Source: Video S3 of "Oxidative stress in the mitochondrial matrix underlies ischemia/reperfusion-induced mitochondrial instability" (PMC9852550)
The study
The authors place a glass coverslip on the centre of a confluent monolayer of neonatal rat ventricular myocytes for 1 h, which restricts oxygen and nutrients (ischemia), then lift it off (reperfusion). They use fluorescent probes to follow mitochondrial inner membrane potential, redox state and calcium.

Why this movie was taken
To record mitochondrial membrane potential and mitochondrial matrix calcium together in the same cells during reperfusion. Both panels show the same 75 x 75 µm confocal field in the centre of a monolayer after 1 h of ischemia. Left, orange: TMRM (loaded at 50 nM for high-magnification confocal imaging), a dye held in polarized mitochondria; signal falls when they depolarize. Right, blue: Ca-bound emission (475 nm) of mitoGECO, a genetically encoded sensor in the mitochondria; brighter when mitochondrial calcium is higher. The numbers 1 and 2 mark two cells. The printed clock gives minutes of reperfusion, from 66 to 179 min; time resolution 30 s. No drug treatment is stated for this movie.

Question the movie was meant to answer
How do mitochondrial membrane potential and mitochondrial calcium behave over time in individual cells during reperfusion, and is there any relation between them?

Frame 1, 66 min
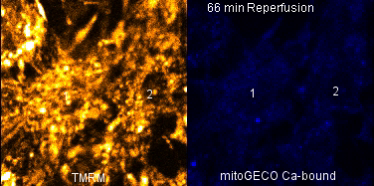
These neonatal rat ventricular myocytes beat by cycling calcium through the cytosol and depend on densely packed mitochondria for ATP. Respiration pumps protons out of the matrix, and the resulting inner membrane potential drives ATP synthase. The same potential pulls calcium into the matrix through the uniporter, while Na/Ca exchange carries it out; modest matrix calcium stimulates dehydrogenases, but overload, especially with oxidative stress, can open the permeability transition pore and collapse the potential. An hour under the coverslip deprived these cells of oxygen and substrate, and reperfusion restores both along with a risk of ROS and calcium stress. The recording asks whether potential and matrix calcium change together, and which changes first.

At 66 min of reperfusion, most mitochondria in cells 1 and 2 are polarized: TMRM is concentrated in grains and short threads packed through the cytoplasm, sparing dark areas that are probably nuclei or gaps between cells. Respiration has therefore probably recovered, although ATP synthase running in reverse could also hold a potential. Matrix calcium appears low, since Ca-bound mitoGECO is faint in both cells apart from a few isolated bright spots. Weak sensor expression could also keep it dim, so a later rise would be more telling. One frame cannot show whether this state is stable.

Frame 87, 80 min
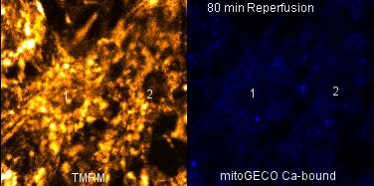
Cell 2's mitochondria are electrically unstable although the cell as a whole stays polarized. About fourteen grains around and below its nucleus lose and regain roughly half or more of their TMRM between successive 30 s scans, each on its own schedule and returning in place, which neither focus drift nor bleaching would produce. Cell 1 is steadier: almost all its mitochondria hold their TMRM, and only two or three bodies flicker, including a rounded one at the border with cell 2 that alternates between filled and ring-like.

Matrix calcium shows no matching swings and no sustained rise, since Ca-bound mitoGECO stays faint and flat in both cells. The flicker therefore begins without visible calcium overload, although small or very local changes could escape a dim sensor.

In oxidatively stressed heart cells, ROS-triggered opening of an inner membrane anion channel can depolarize mitochondria and make them oscillate (PMC2813265); brief pore openings are an alternative. Imaging light itself may promote such flicker in these myocytes (PMC6366697). None of these was tested here.

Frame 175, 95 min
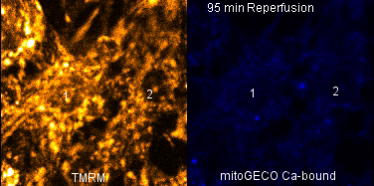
Cell 2's mitochondria go on flickering, so its apparent stability is an average over many unstable units. About fifteen of its grains still drop and regain TMRM from one scan to the next, and a polarized grain within the dark, probably nuclear, area goes almost dark briefly near 80, 84 and 89 min and returns each time. The rounded body at the border with cell 1 also refills briefly, near 80 to 82 and again near 94 min. Most of cell 1 stays steady.

Cell 2's average TMRM declines by nearly a fifth over this interval, about twice the fall in cell 1. Bleaching or dye loss probably explains the shared part; the excess in cell 2 suggests a slow loss of potential or more time spent depolarized, though a small change in focus could contribute.

Matrix calcium stays low, with at most a slight creep in cell 2's Ca-bound mitoGECO. The few bright spots persist almost in place and could be sensor aggregates or persistently loaded mitochondria. Instability of potential thus continues without marked calcium accumulation.

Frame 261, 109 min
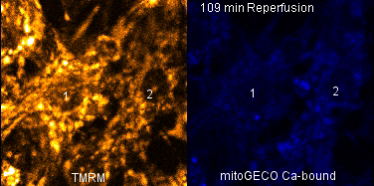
Cell 2's mitochondria begin to load calcium while many are still flickering between polarized and depolarized states. Its Ca-bound mitoGECO creeps up from about 95 to 100 min, accelerates after about 105 and is clearly brighter by 109, in grains around its nucleus and down the cytoplasm below. Cell 1 changes only slightly, which argues against a shift in focus or illumination.

Flickering is no rarer or commoner than before: about sixteen grains in cell 2 still swing, so loading neither starts the flicker nor stops it. Cell 2's average TMRM is now more than a third below its level at 66 min, against about a seventh in cell 1, and most of that fall came before the steep calcium rise. Slow partial depolarization may therefore precede loading, although dye loss and focus contribute. Complete collapse has not occurred.

The remaining potential can still pull calcium through the uniporter. Cytosolic calcium probably rose or Na/Ca exchange slowed; in similar myocytes reperfused after simulated ischemia, cytosolic overload comes before mitochondrial overload (PMC6366697). Neither is measured here, and matrix pH can also alter the sensor.

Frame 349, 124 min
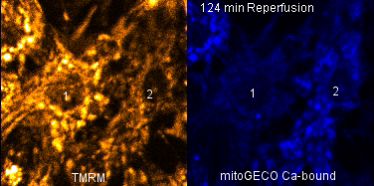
Calcium-loaded mitochondria in cell 2 still lose and regain potential, without visibly losing their calcium each time. Cell 2's Ca-bound mitoGECO climbs steeply until about 119 to 121 min and then levels off. Once loaded, single grains below its nucleus swing three- to fourfold in TMRM between scans while their mitoGECO stays nearly constant. The steady sensor shows that they remain in the optical section, so these are real changes of potential. Brief depolarization evidently does not empty the matrix, probably because it is short or leaves calcium exits closed. Cell 2's average TMRM falls only slightly, so heavy loading does not promptly cause collapse.

The unnumbered neighbour beyond cell 1 loads too. Its mitoGECO lifts weakly from about 109 min, jumps between 117 and 119 and peaks near 121 to 122. Its TMRM dips by about a tenth at the peak and starts to recover by 124, consistent with mild reversible depolarization under calcium uptake, although a small movement at that time could contribute.

Cell 1 makes a smaller rise with its maximum near 121 min, then ebbs a little while staying polarized. The shared timing suggests a common trigger or communication between the cells, but does not prove it.

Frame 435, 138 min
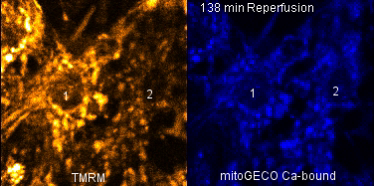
Cell 1's mitochondria now load calcium while polarized, about half an hour after cell 2's. Cell 1's mitoGECO lifts from about 132 min, is clear by 136 and still climbing at 138, in grains around its nucleus that match its TMRM-rich mitochondria. Its average TMRM slips by only several per cent, so no collapse triggered the uptake; probably cytosolic calcium rose or efflux slowed.

Cell 2 moves from flickering into sustained depolarization. Its average TMRM holds until about 130 min, then falls by about a quarter by 138 as threads fade to scattered grains. The number of grains that still flicker drops, as more fail to repolarize. Its mitoGECO stays level throughout, so matrix calcium has not escaped detectably. Calcium-induced leak, failing respiration or low-conductance pore opening could explain this; in other cells, calcium-induced depolarization can precede high-conductance pore opening (PMC9647522).

The upper-left neighbour loses only about a third of its mitoGECO rise and then holds a plateau from about 132 min, with TMRM recovered. One of its brightest mitochondria, steady until now, starts to flicker strongly from about 125 min, after its own calcium peak.

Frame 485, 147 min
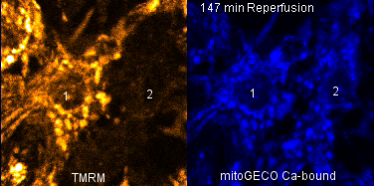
Cell 2 completes its collapse, and the loss proceeds mitochondrion by mitochondrion rather than as one synchronous event. TMRM grains around its nucleus mostly fade by about 142 min, while rounded grains in its lower cytoplasm last until about 144 and are almost gone by 145 to 146. Flickering in cell 2 stops with this loss. It comes some 40 minutes after calcium began to rise, probably as individual mitochondria pass their own threshold for leak, respiratory failure or pore opening.

Cell 2's matrices do not empty: its average mitoGECO rises slightly further as the last potential goes. Some grains dim and others brighten, so the final step differs between mitochondria. Slow Na/Ca-exchange efflux at low potential, or high cytosolic calcium reaching the matrix through open pores, could keep the sensor bound.

Cell 1, directly alongside, loads to a peak near 145 min and then starts to unload. Its TMRM dips about a tenth below its 130 min level at that peak and begins to recover, consistent with mild reversible depolarization, although the cell also shifts slightly. The collapse stops at its border. The rounded body there keeps flickering in TMRM while its mitoGECO stays high. The upper-left neighbour also begins to unload near 145 min.

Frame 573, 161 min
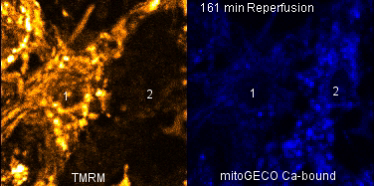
Cell 1's mitochondria clear their calcium load without giving up their potential, so loading is reversible in this cell and does not commit it to collapse. Cell 1's Ca-bound mitoGECO falls fastest near 147 to 148 min, is halfway down by about 151 and is close to its starting level by 161, while its average TMRM returns to the level before loading. Most of its mitochondria stay polarized as their calcium falls, so pore opening throughout the cell is an unlikely exit route. Probably cytosolic calcium fell and potential-supported Na/Ca exchange exported the excess.

The recovery leaves some mitochondria unstable. In cell 1, several grains below and beside the nucleus that were steady before and during loading begin to flicker in TMRM, one from about 149 min and others from about 154 to 157, while their mitoGECO keeps falling smoothly. Residual oxidative stress, brief pore openings or accumulated light exposure could cause this.

The upper-left neighbour unloads over the same minutes. Cell 2 stays depolarized and its mitoGECO declines only by about a tenth, which argues against focus drift or bleaching as the cause of the faster falls.

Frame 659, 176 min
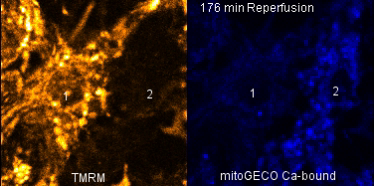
The two neighbouring myocytes hold opposite average states, but cell 1 is no longer as quiet as it was. Its mitochondria mostly stay polarized and their Ca-bound mitoGECO drifts down to its starting level, with no second wave of uptake. Within that state, about five or six of its mitochondria repeatedly lose and regain TMRM, more than in most of the time before loading, and the upper-left neighbour develops several flickering mitochondria as well. Their mitoGECO stays low and does not follow the swings, so instability is again separate from measurable calcium accumulation.

Cell 2 shows no recovery of potential about half an hour after its collapse, and none of its mitochondria flicker. Its mitoGECO falls by only a further tenth or so and remains well over twice its starting level, in discrete grains that barely move. The sensor protein is therefore still held in mitochondria. Permeability transition is not excluded, because the pore passes ions and small solutes but not proteins. Sustained mitochondrial calcium signal after loss of potential has also been seen in similar myocytes (PMC6366697). High cytosolic calcium or stalled efflux could explain it; neither is measured here.

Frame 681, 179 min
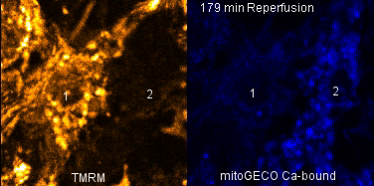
Cells 1 and 2 keep their opposite average states to the end. Cell 1 remains largely polarized with very faint Ca-bound mitoGECO, yet several of its mitochondria are still flickering in TMRM, including the rounded body at its border with cell 2, which fills and empties more than once in these minutes. Cell 2 regains no potential and its mitoGECO stays bright in the same grains. Cell 1 is therefore electrically unstable in places but shows no sign of general failure.

Over the whole movie, three behaviours separate. Single mitochondria flicker at low and at high matrix calcium, without matching mitoGECO swings. Whole-cell loading develops over ten to twenty minutes and can reverse, as in cell 1 and the upper-left neighbour. Lasting collapse occurs only in cell 2, after prolonged loading, with calcium signal retained. Loading may therefore contribute to collapse without being sufficient, and it is not needed for flicker. So few cells cannot establish cause.

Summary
Respiring cardiac mitochondria maintain a membrane potential that drives ATP synthesis and can pull calcium into the matrix; Na/Ca exchange is the main known exit. From the start, when matrix calcium was low, about fifteen mitochondria in cell 2 and two or three in cell 1 repeatedly lost and regained TMRM within 30 to 60 s. Cell 2's average TMRM fell by more than a third by 109 min. Its Ca-bound mitoGECO crept up from about 95 to 100 min, rose steeply after 105 and levelled off near 120, while single mitochondria kept flickering. Lasting depolarization spread through cell 2 from about 131 min, was complete by about 146 and had not reversed by 179, yet mitoGECO stayed bright. The upper-left neighbour loaded to a peak near 121 min, lost about a third of its rise by 132 and unloaded the rest mainly after 145. Cell 1 loaded from about 132 to 145 min and unloaded by about 161. Both stayed polarized apart from a dip of about a tenth in TMRM at their peaks, and some of their previously steady mitochondria flickered afterwards. Cytosolic calcium, efflux and oxidative stress probably set each course; none was measured here.

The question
The movie answers this in large part: the relation depends on the scale. For single mitochondria, rapid swings of potential are not matched by matrix calcium. They occur in cell 2 at low calcium (66 to 95 min), continue at high calcium (109 to 124 min) with nearly constant mitoGECO in the same grains, and occur in cell 1 after it has unloaded (161 to 179 min). For whole cells, calcium loading precedes lasting collapse in cell 2 (109, then 138 and 147 min) but does not ensure it: cell 1 is loaded and polarized at 138 min and unloaded and polarized at 161. Depolarized mitochondria retain the calcium signal, whereas polarized ones can clear it. In similar myocytes reperfused after simulated ischemia, cytosolic and then mitochondrial overload also came before loss of potential (PMC6366697). Whether calcium causes collapse remains open: few cells are seen, nothing was blocked, and Ca-bound emission alone is affected by sensor amount and pH.

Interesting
Loaded mitochondria in cell 2 swing three- to fourfold in TMRM without releasing visible calcium. Confidence that potential really changes is high, because the steady sensor shows they stay in the section; the mechanism is unknown. A ROS-triggered anion channel (PMC2813265), brief low-conductance pore openings and imaging light are candidates. Channel or pore inhibitors, antioxidants and a lower light dose would separate them.

Cell 1 and the upper-left neighbour both begin to unload near 145 min, as cell 2's collapse finishes; their earlier rises also coincide near 121 min. Calcium or another signal might cross gap junctions until they close. Confidence is low with one field. Cytosolic calcium imaging, dye-transfer tests and gap-junction block would test it.

Cell 2 keeps a high matrix calcium signal for over 30 min without potential. Observation confidence is high, mechanism low: stalled efflux, high cytosolic calcium and matrix pH are all possible. Ratiometric mitoGECO with cytosolic calcium and pH sensors, calcium chelation, and Na/Ca-exchange or pore inhibitors would help.

